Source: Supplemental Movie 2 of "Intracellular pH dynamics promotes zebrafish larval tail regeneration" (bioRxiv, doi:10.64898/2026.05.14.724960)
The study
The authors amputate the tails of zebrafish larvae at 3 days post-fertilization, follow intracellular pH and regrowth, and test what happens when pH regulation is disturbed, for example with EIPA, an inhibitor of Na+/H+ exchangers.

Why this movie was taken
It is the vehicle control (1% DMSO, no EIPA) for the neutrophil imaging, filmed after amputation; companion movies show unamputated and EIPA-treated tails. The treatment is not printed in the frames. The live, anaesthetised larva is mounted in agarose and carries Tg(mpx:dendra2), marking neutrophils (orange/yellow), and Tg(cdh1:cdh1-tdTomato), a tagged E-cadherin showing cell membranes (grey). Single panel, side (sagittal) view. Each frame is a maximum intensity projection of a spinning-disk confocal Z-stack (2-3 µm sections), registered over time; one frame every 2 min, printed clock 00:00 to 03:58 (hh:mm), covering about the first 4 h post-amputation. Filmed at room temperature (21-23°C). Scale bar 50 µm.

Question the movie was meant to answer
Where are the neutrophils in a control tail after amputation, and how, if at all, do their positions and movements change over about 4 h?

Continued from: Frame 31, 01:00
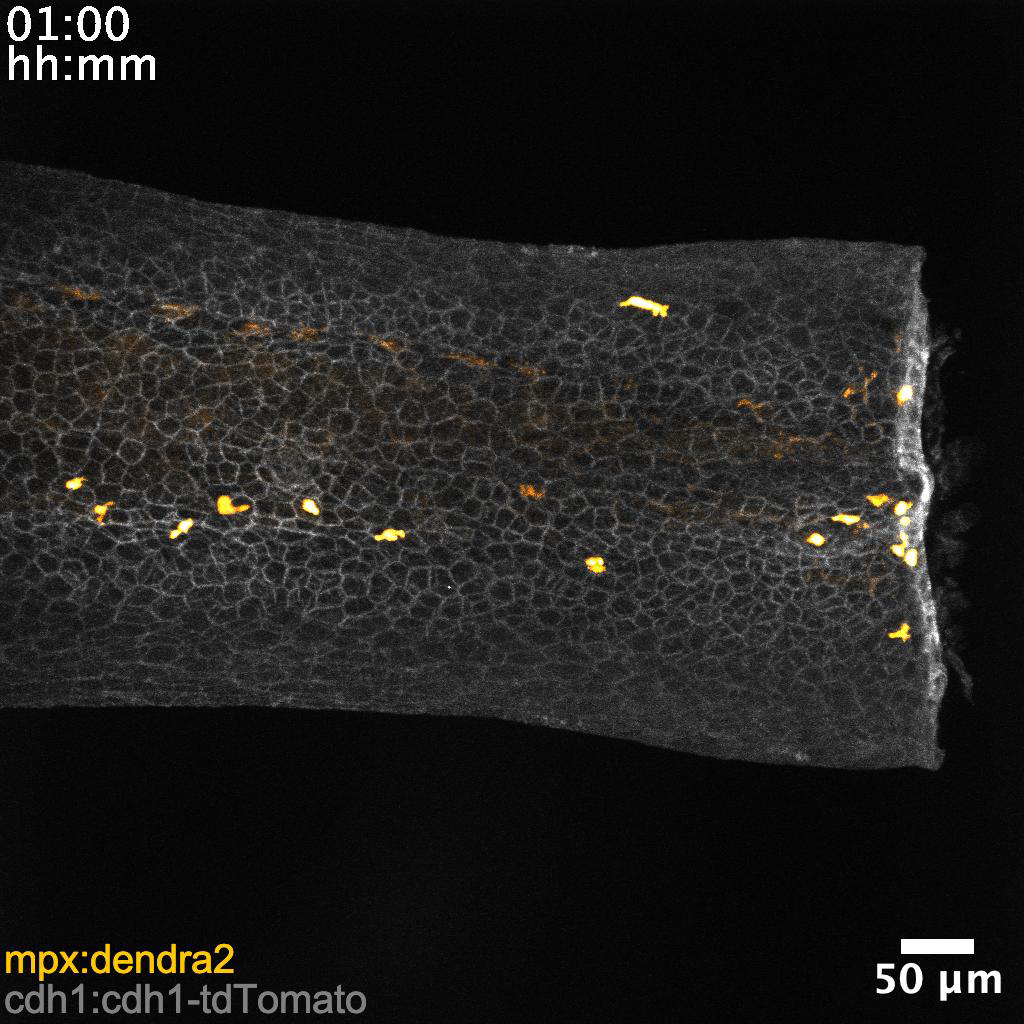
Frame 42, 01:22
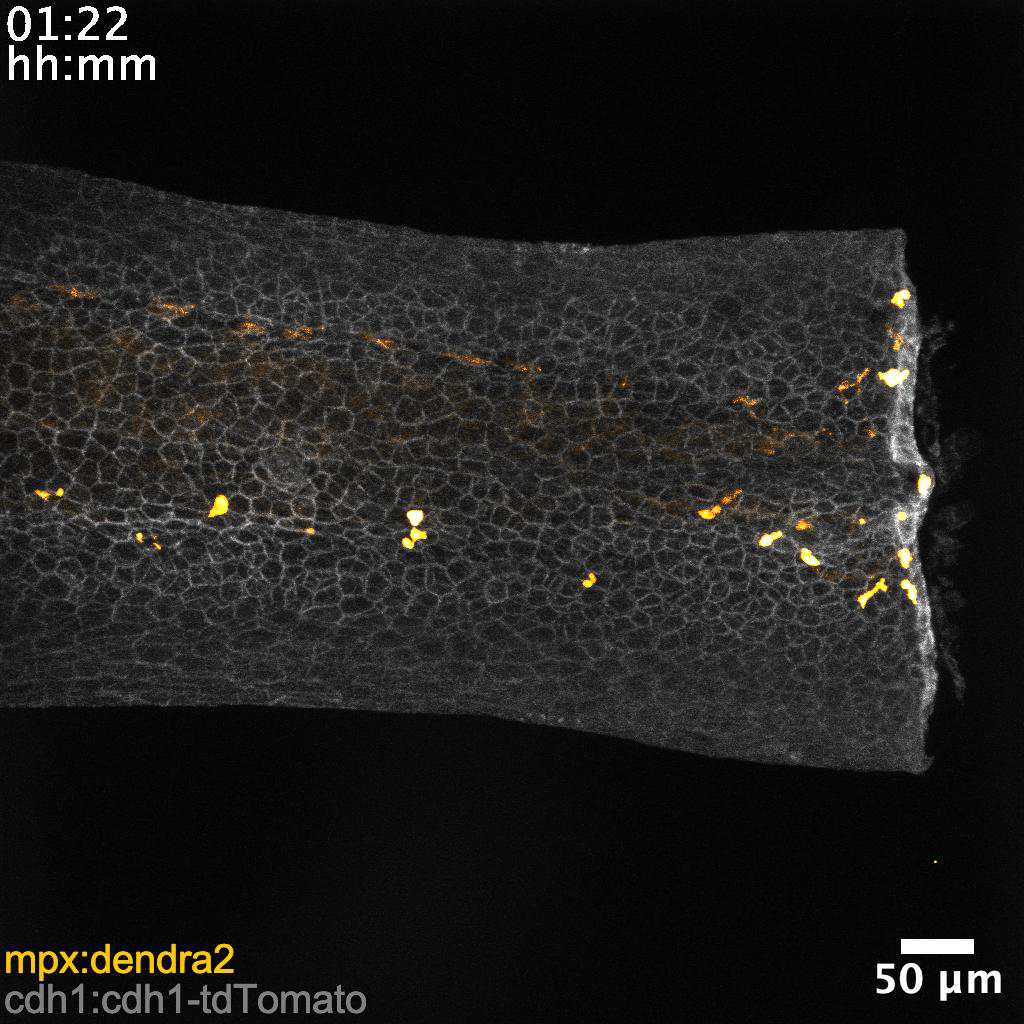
The wound still recruits neutrophils, but they now spread along the cut instead of packing into one cluster. The far dorsal neutrophil finally commits: it runs elongated about 65 µm in four minutes, then slows and reaches the dorsal margin, strengthening the case for long-range attraction. The cell already there backs off about 40 µm, returns and moves dorsally along the edge, so leaving can be a brief excursion, as expected if some attractant persists.

The ventral cluster briefly tightens to about five or six cells, then disperses: one neutrophil settles inside the outward bow of the edge over the trunk core and another loops ventrally and back. Roughly five cells now occupy the margin over about 200 µm, arguing against a self-amplifying swarm. Others mingle headward, where crossings obscure identities.

Reservoir supply continues in steps. One neutrophil pauses about 350 µm from the wound until another joins it, while a dim cell crosses the trunk core woundward.

The epidermal edge lengthens roughly another 4%, its dorsal corner draws about 12 µm headward, and the bow over the trunk core rounds into a bulge some 15 µm high, so the margin is still remodelling.

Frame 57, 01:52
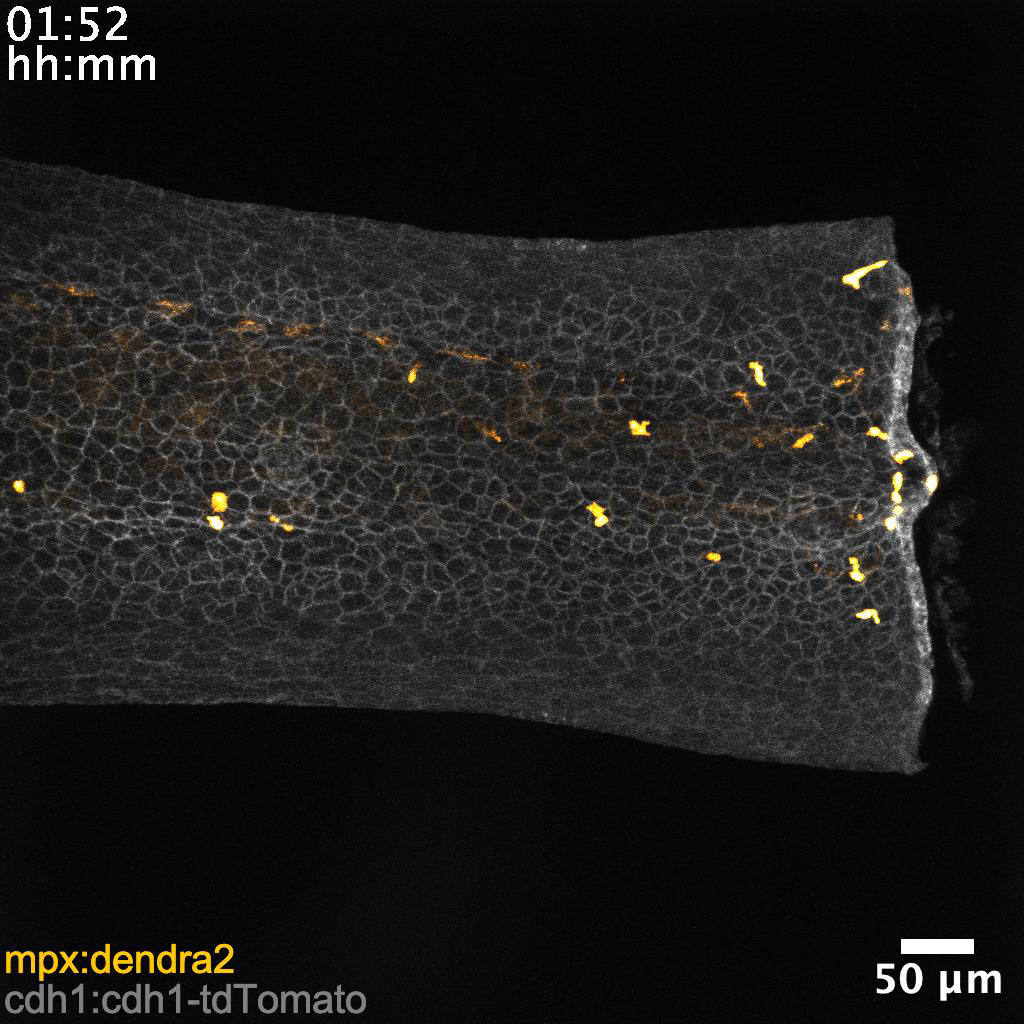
Neutrophils now gather at the wound and leave it at the same time, so this is turnover rather than simple build-up. The most ventral margin cell runs about 50 µm dorsally into a renewed cluster near the trunk core. The cluster stretches headward and shifts dorsally, leaving five or six compact cells along about 65 µm of edge. This repeated gathering weakens my earlier argument against local relay signalling, though a persistent damage hotspot could also explain it.

Departures now travel far. Two dorsal neutrophils meet at the margin; one then apparently leaves, ending about 100 µm headward, while the other stretches out. Another leaves the cluster region and ends about 190 µm from the edge, and a third, already headward, crawls roughly 190 µm farther at 7-8 µm/min. Such sustained runs suggest reverse migration rather than brief excursions.

The waiting pair on the ventral border splits. One advances about 125 µm woundward, then pauses. The other turns dorsally and crosses the trunk as a straight rod, roughly 90 µm by 01:38, fades, and probably reappears near the dorsal trunk border by 01:50. A track that narrow suggests it follows a segmental vessel or muscle boundary, not the wound gradient.

The E-cadherin-rich margin now bulges about 20 µm outward, with a neutrophil at its outer rim; a persistent fold could explain this.

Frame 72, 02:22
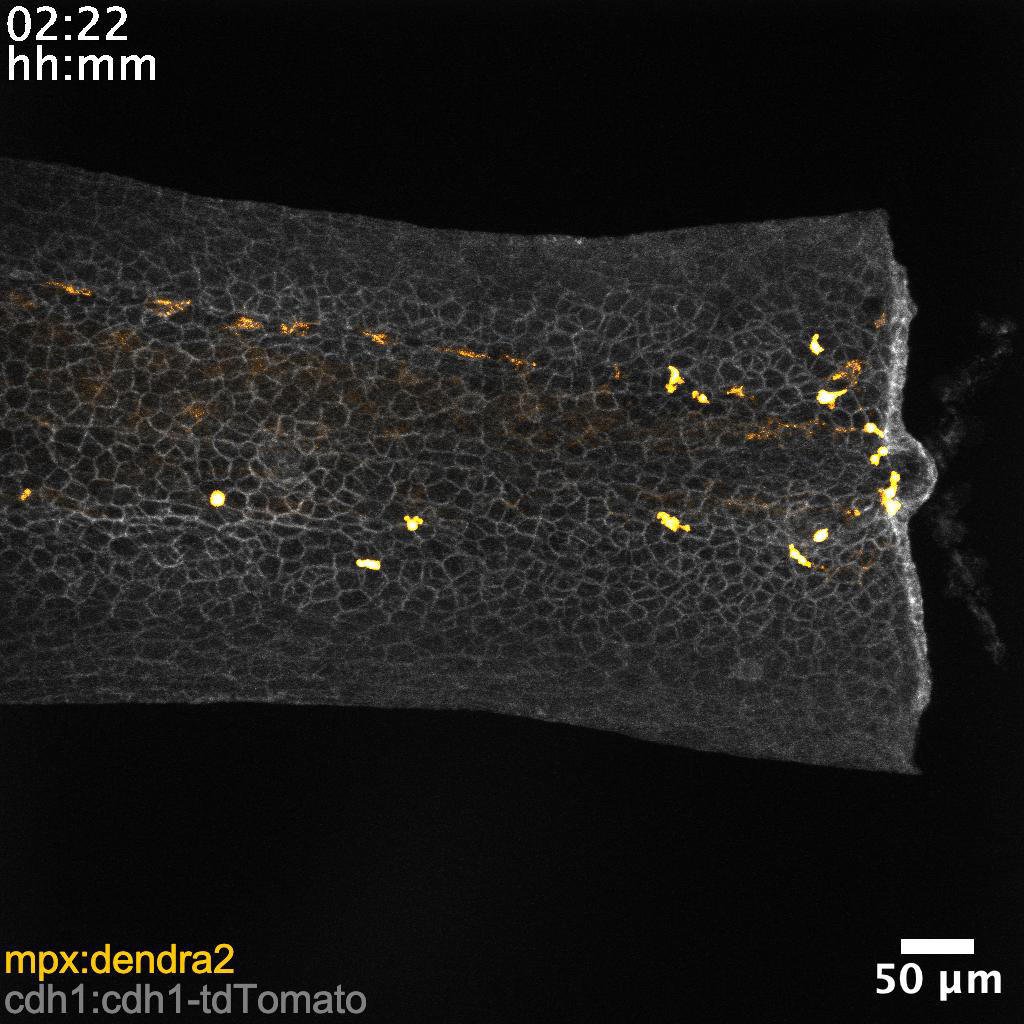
The neutrophils still turn over, but some retreats now look less like lasting departures. The cell that had left the cluster region for the trunk core withdraws another 75 µm by about 02:08, then reverses and returns about 95 µm woundward at roughly 7 µm/min. This weakens my reading of such runs as reverse migration: the cells probably still sense attractant, at least intermittently. The farthest runner instead fades from the projection by about 02:00, so its fate is unknown. The trunk-crossing neutrophil comes back down almost the same line to the ventral border by 02:00, as if confined to one path.

At the wound, one neutrophil leaves the cluster region and crawls dorsally along the edge, roughly 85 µm in ten minutes. It meets the dorsal cell, itself returning from an excursion, and both end 45-60 µm inside the margin. Two ventral cells lie similarly far in, leaving about five at the edge. Along the ventral border, one neutrophil advances 50 µm then stalls, while two lie 100-135 µm woundward of the reservoir's still-rounded cell.

The marginal bulge becomes a smooth, E-cadherin-covered dome, scarcely taller than before, which neutrophils enter and then vacate. Its alignment with the trunk core suggests extruding notochord rather than the simple folding I proposed. In excised zebrafish tails such a bead forms within minutes (PMC6167316), so its slow appearance here leaves this tentative.

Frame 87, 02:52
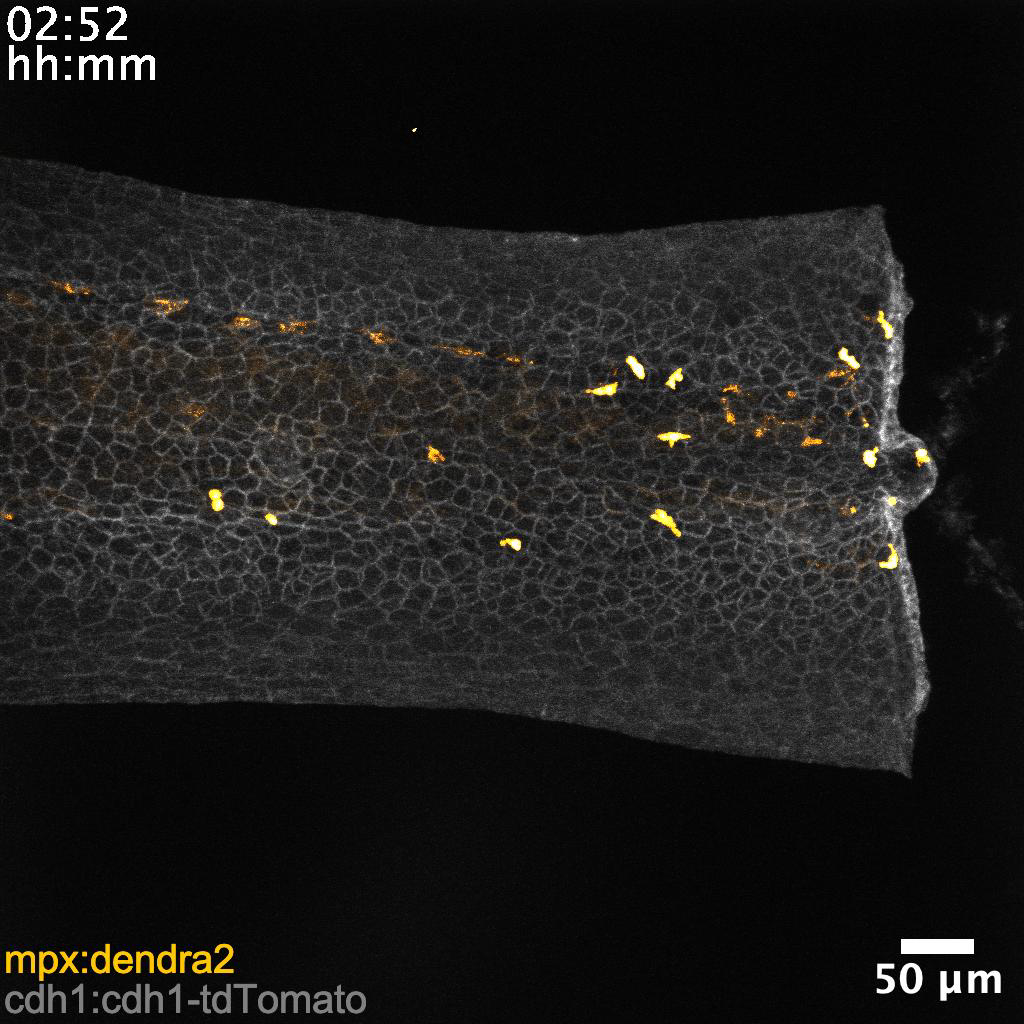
The wound's neutrophils gather once more, then disperse, and departures now outweigh returns, which partly restores the case for reverse migration. Until about 02:36, several cells pack at the dome's dorsal base. They then break up: one runs about 110 µm headward in ten minutes, others spread dorsally along the cut, and one enters the dome and reaches its outer rim. Only about five remain at the margin or in the dome.

The two dorsal cells that had backed off retreat roughly another 110 µm, and one in the trunk core withdraws about 145 µm at 6-7 µm/min. Yet another retreats about 120 µm, then reverses about 75 µm woundward, so attractant probably still competes with dispersal, although undirected crawling would also mix departures and returns. Along the ventral border, two neighbours move about 70 µm in opposite directions while a third changes shape without moving, arguing against one shared cue commanding all cells.

The dome barely grows, so any notochord extrusion has probably stalled.

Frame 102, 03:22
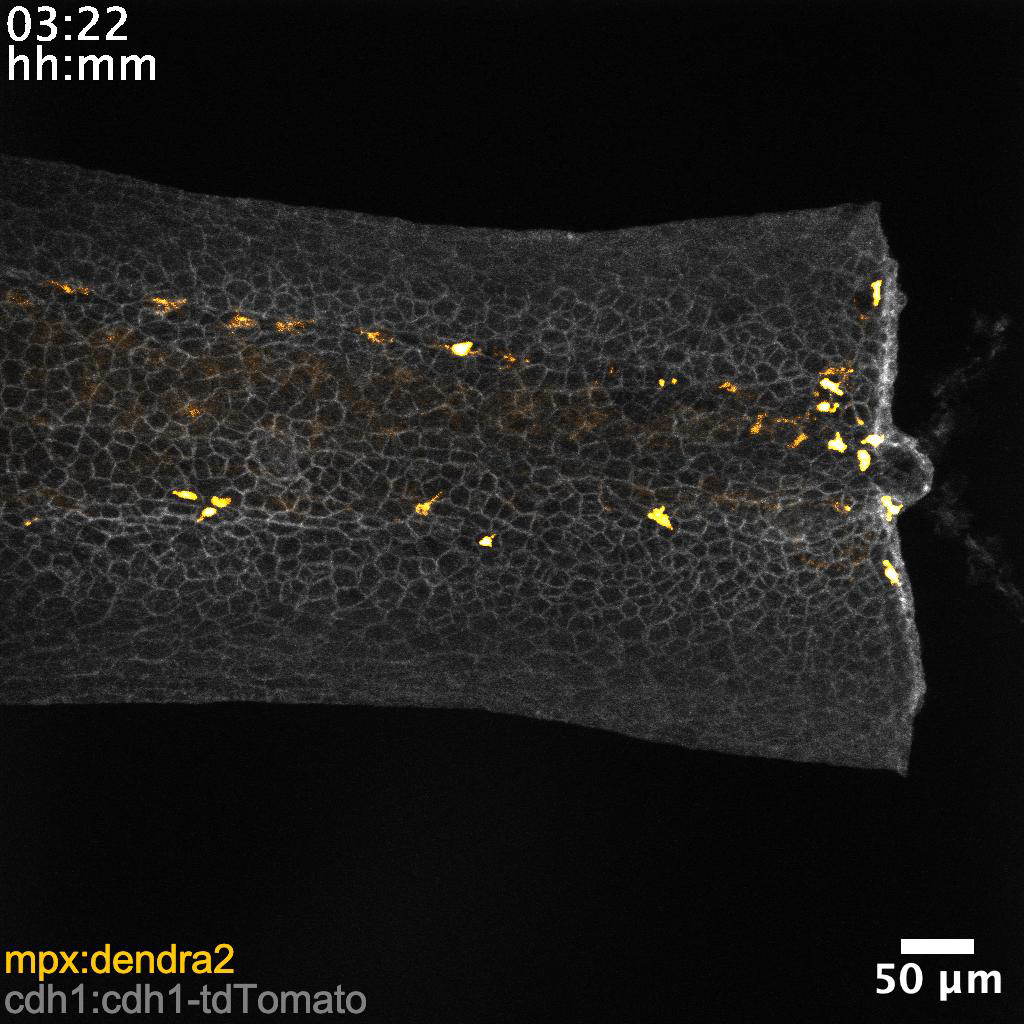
The wound is recovering neutrophils, so the earlier excess of departures was a temporary swing rather than the onset of lasting reverse migration. About eight cells now lie within roughly 45 µm of the edge. Of the four that had withdrawn near the trunk core, two mingle, turn woundward together and return about 110 µm, while a third keeps going headward at 4-5 µm/min. The same neighbourhood thus yields opposite choices, suggesting that cells differ in responsiveness or locally influence one another.

The fourth rounds up, stays put for about 15 minutes, then leaves two small dendra2 spots. Apoptotic fragmentation is possible, though the cell may have left the imaged depth.

At the margin, one neutrophil patrols dorsally and back, and a ventral one probably retreats about 65 µm, then returns. The dome is unchanged but vacated, with cells gathered at its base. The reservoir cells regroup without advancing, so returning cells, not fresh supply, appear to sustain the wound's population.

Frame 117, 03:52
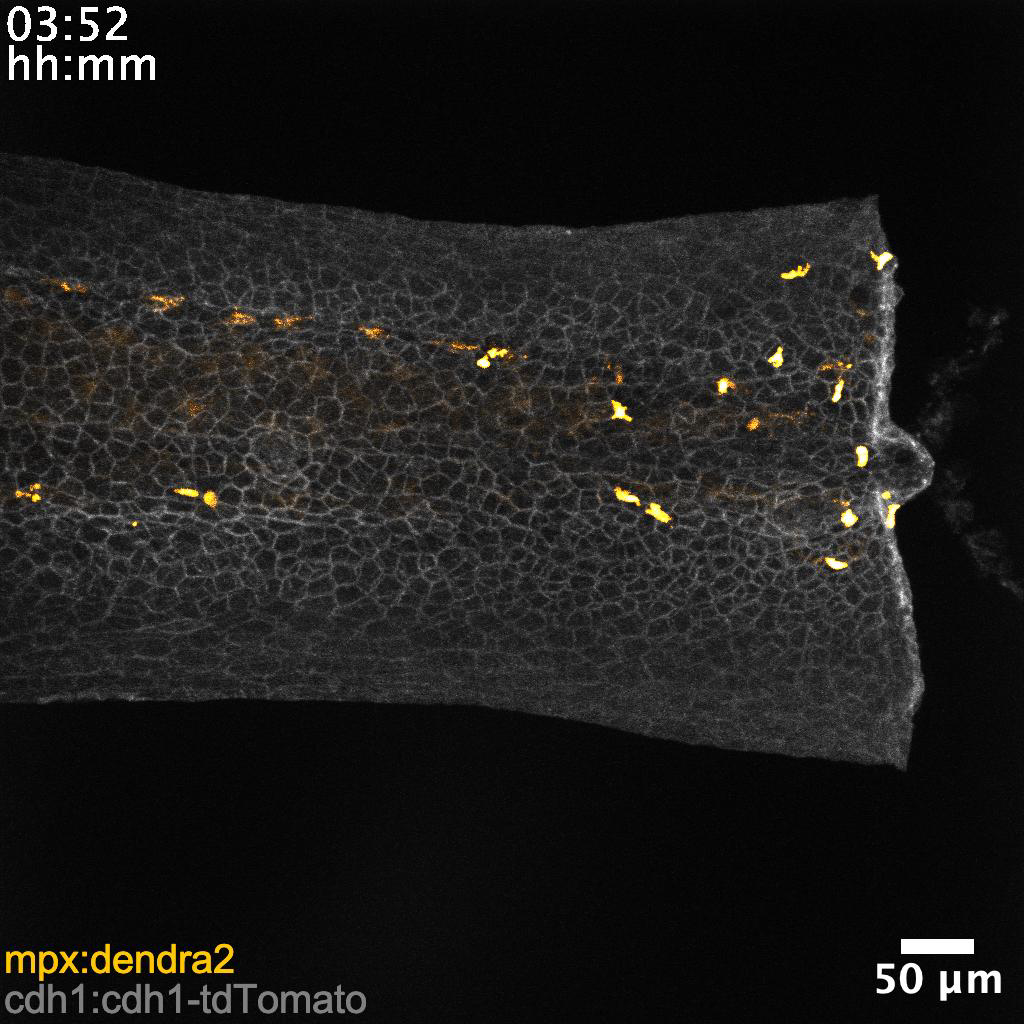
The neutrophils are spreading out again: the 03:22 recovery was one more swing, and about six now lie within 45 µm of the edge, with three or four others 60-180 µm headward. At the dorsal margin, one cell withdraws about 60 µm into the fin while another, probably from the dome's base, runs dorsally along the edge and takes its place. A ventral cell patrols some 70 µm ventrally, then probably returns to the dome. The pair that had come back retreats, yet cells in that neighbourhood later turn woundward as another runs headward, so attraction seems to compete with dispersal.

The two dendra2 spots give way to an intact neutrophil at nearly the same place, so depth change explains them better than the apoptosis I considered.

Along the ventral border, one neutrophil advances about 100 µm at 3 µm/min and reaches another that stays put throughout. Limited recruitment thus continues alongside local recycling, while the dome remains unchanged.

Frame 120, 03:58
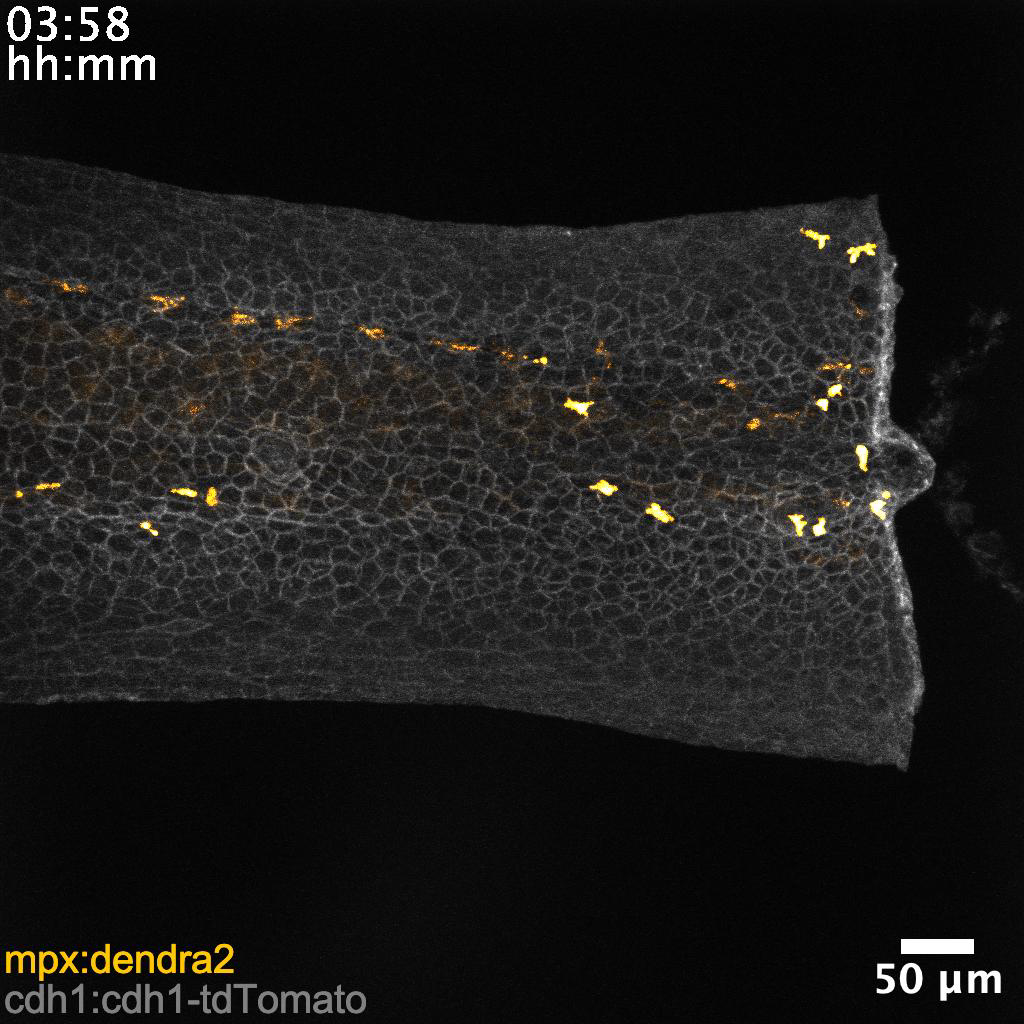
The neutrophils end the film still turning over, neither massed at the wound nor dispersing for good. Above the trunk core, one crawls about 45 µm woundward at 7-8 µm/min and stops beside another some 35-40 µm from the edge. Below it, two draw together while retreating about 20 and 35 µm, and the dorsal-margin cell also backs off slightly. Five cells now lie within 45 µm of the edge, with three more just beyond, not counting the small body that has stayed put throughout. Such short moves and pairings could reflect a weak attractant plus local neutrophil interactions, but chance encounters between undirected crawlers fit as well: in the wound half of the tail, cells have shown little net woundward bias since about 00:32 and now average about 4 µm/min, against nearly 7 in the first 24 minutes.

Farther in, one neutrophil runs nearly 30 µm headward while another along the dorsal trunk border runs about 30 µm tailward and dims. A third shrinks from view, probably leaving the imaged depth, and one brightens beside the reservoir. The dome is unchanged.

Over four hours, this control tail thus shows rapid early recruitment, then fluctuating occupancy sustained by arrivals, excursions and returns, without clear resolution.

